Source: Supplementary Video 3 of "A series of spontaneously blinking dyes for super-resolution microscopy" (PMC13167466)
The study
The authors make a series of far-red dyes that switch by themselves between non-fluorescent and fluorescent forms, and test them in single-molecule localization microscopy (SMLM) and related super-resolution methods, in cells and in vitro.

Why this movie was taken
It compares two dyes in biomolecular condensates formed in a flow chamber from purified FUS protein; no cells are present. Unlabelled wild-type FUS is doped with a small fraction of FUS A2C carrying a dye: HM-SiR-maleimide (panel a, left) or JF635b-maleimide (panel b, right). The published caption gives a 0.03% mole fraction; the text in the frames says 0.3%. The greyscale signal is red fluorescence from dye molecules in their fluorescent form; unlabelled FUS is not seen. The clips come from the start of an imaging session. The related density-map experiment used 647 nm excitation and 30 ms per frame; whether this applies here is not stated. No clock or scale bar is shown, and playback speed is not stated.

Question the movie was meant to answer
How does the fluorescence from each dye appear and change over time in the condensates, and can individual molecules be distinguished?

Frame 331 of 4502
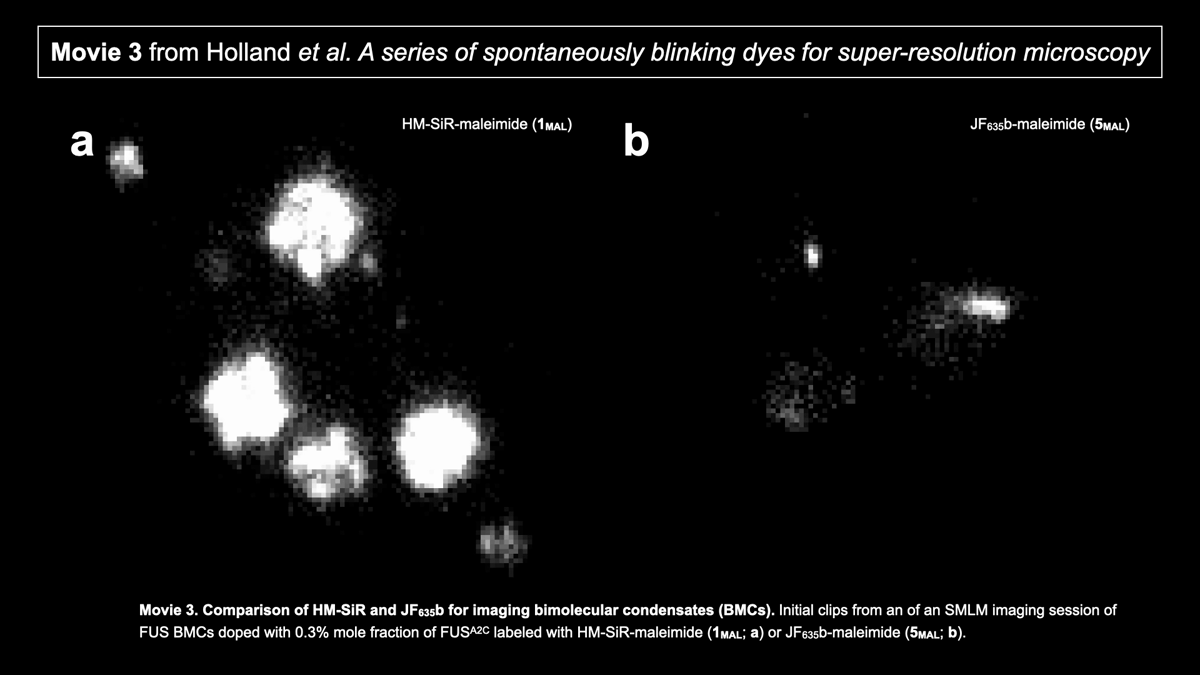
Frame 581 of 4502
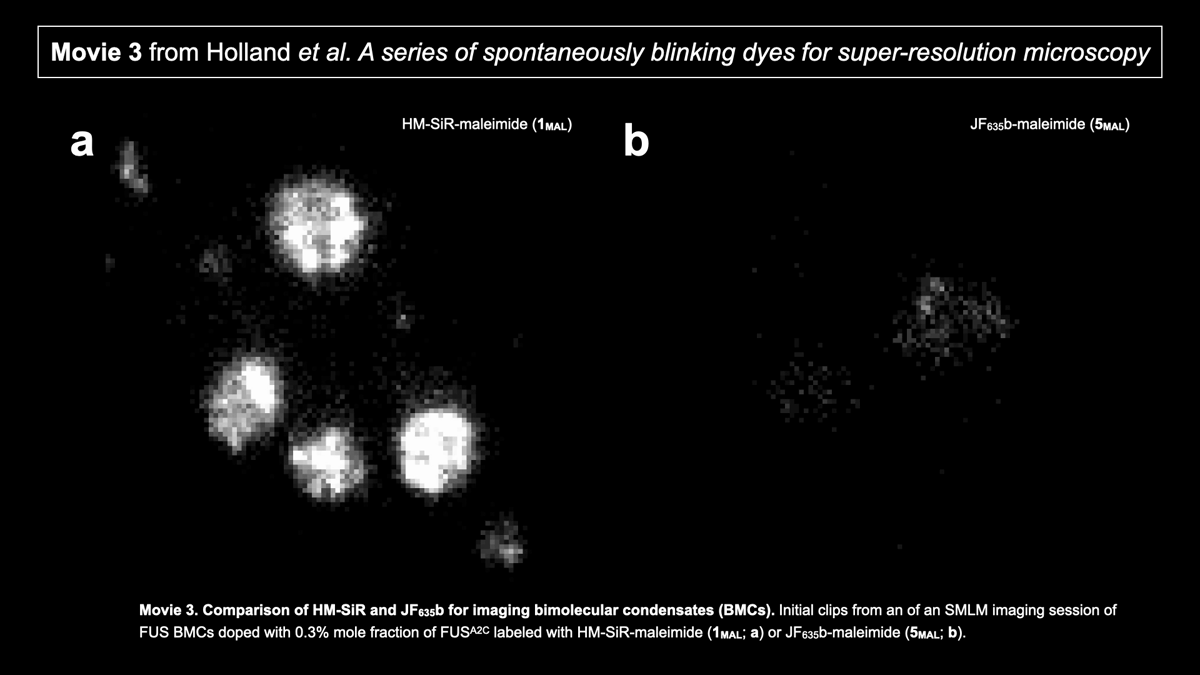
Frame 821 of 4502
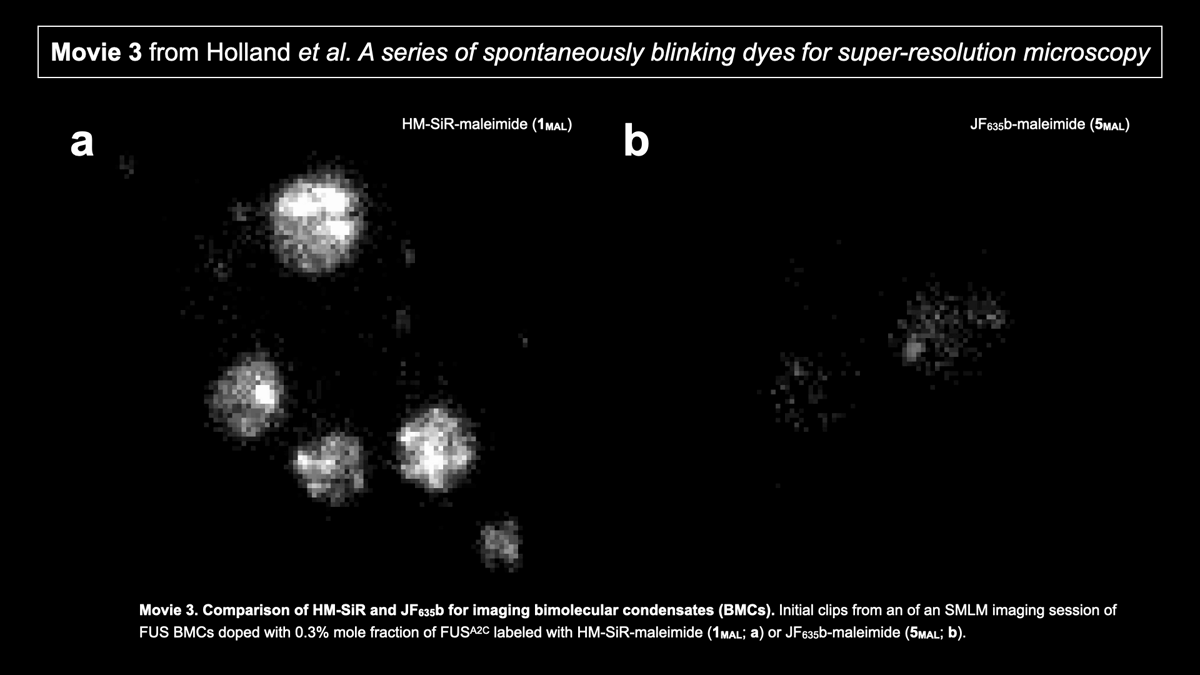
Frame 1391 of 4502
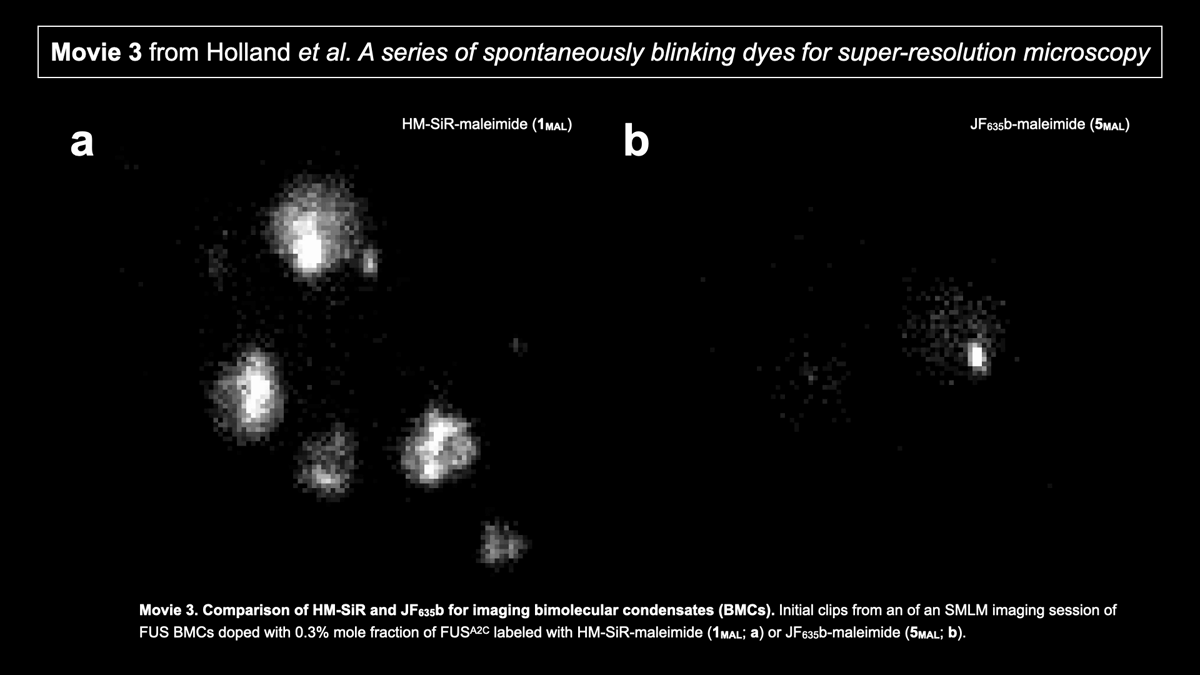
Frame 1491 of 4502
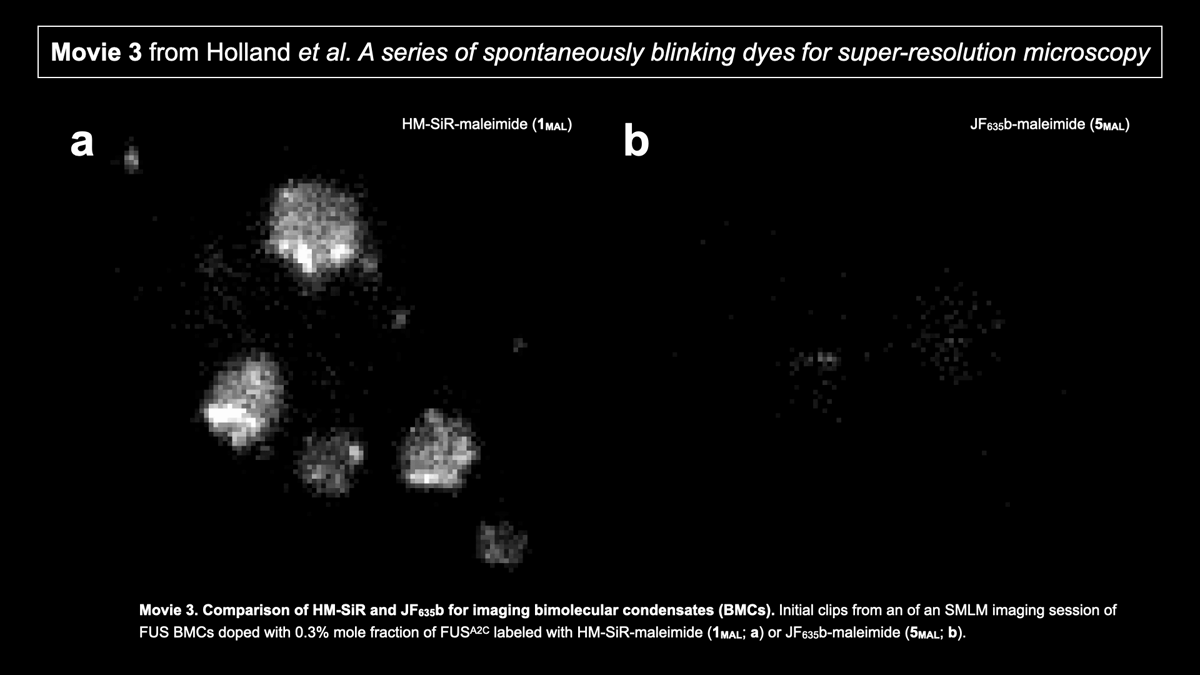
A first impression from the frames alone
Stretched JF635b spots tend to lie along the local condensate edge, so they could be FUS moving along the interface. The notes read the two perpendicular stretch directions as astigmatic depth encoding. In the sampled frames, though, sideways-stretched spots sit mainly at top or bottom edges (2186 top of the larger condensate, 1672 its base, 2572 top of the smaller). Tall spots sit mainly at left or right edges (1391, 3001, 3729, 3215). The signal at the larger condensate's upper-right edge in frame 331 is slightly tilted, roughly along the edge. This would fit labelled FUS confined to the surface and sliding along it during an exposure. Astigmatism remains the simpler explanation. Examples are few and read by eye, and 2321 (sideways) and 2958 (tall) look more interior.

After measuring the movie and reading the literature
Stretched spots are depth-coding optics, not edge sliding
The stretched dye spots mostly line up with the camera's two axes even where the droplet edge is diagonal, as expected from the depth-coding optics the authors used, while a weaker tendency to follow the edge remains and is probably due to overlapping molecules.

What could not be done comes first. No depth calibration, immobilised-dye control on this microscope or stroboscopic recording was available, and part of the first reader's impression survives measurement.

Labelled FUS molecules in the two JF635b condensates often appear as short bars. The reader saw sideways bars at the top and bottom edges and upright bars at the sides, and asked whether FUS slides along the surface during an exposure. After recovering the native camera pixels, I fitted each isolated spot with an ellipse free to point anywhere. The bars are real, and 124 of 134 well-fitted elongated spots lie within 22.5 degrees of a camera axis.

Diagonal edges separate the two ideas. There, 22 of 26 spots follow a camera axis and 4 follow the edge; with looser fits the numbers are 47 and 16 of 61. Simulated sliding streaks were recovered in 44 of 44 diagonal cases, so sliding as the general cause would have been seen. All 30 interior spots follow the camera axes. One small separate body has 15 of 17 upright spots whatever its local edge, and panel a's other dye shows the same axes in 521 of 652 spots.

A weaker edge tendency remains. Edge spots are more tangential than shuffled ones: 0.19 in 58 well-fitted spots, 0.32 in 141 loosely fitted ones. One recurring site on the larger condensate accounts for much of the strict excess but not of the loose one, and the smaller condensate has its own. My simulation of random astigmatic spots gave only 0.06-0.08. The excess is larger in busy frames and with poorer fits, which favours overlapping molecules, but quiet-frame samples are small and their poorest fits stay tangential. The source of this residual is therefore inferred.

The paper explains the main effect. Its Methods say 60 nm rms astigmatism was imposed for these condensates so that spot shape reports depth. Fig. 1n-p and Extended Data Fig. 7 use those depths to draw domed, patchy condensates, with no claim about interface motion. The nearest other paper opened, PMC12047979, reports FUS nanodomains gathering at the periphery with age; these bars do not test that.

I conclude that, in these two condensates, the stretching is mainly engineered optics already described in the source. A sliding minority is not excluded, but the evidence does not call for one.

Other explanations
1. FUS sliding along the interface as the main cause of the stretch: about 2%. For: pooled tangential excess in edge spots, in the smaller condensate too. Against: 22 of 26 diagonal-edge spots follow the camera; a simulated sliding population was recovered 44 of 44; interior spots stretch on the same axes.
2. Overlap of neighbours at an edge (more lie along it than across) plus uneven condensate background, as main source of the residual excess: about 55%. For: excess rises from 0.19 to 0.32 with poorer fits, and is larger in busy than quiet frames (0.28 vs -0.31 strict; 0.36 vs 0.12 loose). Against: simulated overlap gave only 0.06-0.08; quiet-frame samples are small, and the poorest fits stay positive in quiet frames (0.34, n=18).
3. Local height differences or repeat blinks at one site, as main source of the residual: about 30%. For: 11 lower-rim spots carry much of the strict excess (0.19 to 0.10 without them). Against: the loose excess survives their removal (0.21, p=0.0003) and the smaller condensate keeps its own.
4. Pixel or codec artefact as the main cause of the stretch: about 3%. For: Movie 1 spots on fixed H2B, coarsely sampled, favour the camera axes too (44 of 51 and 29 of 45). Against: here the long sigma is about twice the short one on the recovered native grid, and one small body shows a single direction.

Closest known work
PMC13167466 (source, opened at keyword passages): same experiment; spot ellipticity is engineered astigmatism for depth, which leaves nothing new in the stretch itself. PMC12047979 (nearest other paper, opened at keyword passages): single-molecule tracking in FUS condensates finds nanodomains gathering at the periphery with age and guest dye enriched at the interface; it concerns positions and mobility, and the passages read do not report tangential blur. PMC10526803 (abstract opening only): mRNA confined at granule boundaries in cells. PMC10050076 (abstract opening only): motion blur used to obtain diffusion, not condensate edges. Left over: only the weak, unexplained edge tendency, which has ordinary candidate causes.

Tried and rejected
Repeated or blended frames: none. Random astigmatic spots: bias 0.06-0.08, too small to explain the loose excess; its background was uniform and brighter than the real one. Sliding positive control: detected, but it used ideal straight streaks, so weak or Brownian sliding could be missed. Hot spot as sole source of the excess: rejected, since the loose set and the smaller condensate keep an excess. Movie 1 as a round-spot control: failed, as its spots also look axis-stretched. One control script returned nothing and was rerun smaller. Only every 8th frame was decoded, so no tracking. Spots may include repeat blinks of one molecule, so p values are optimistic.

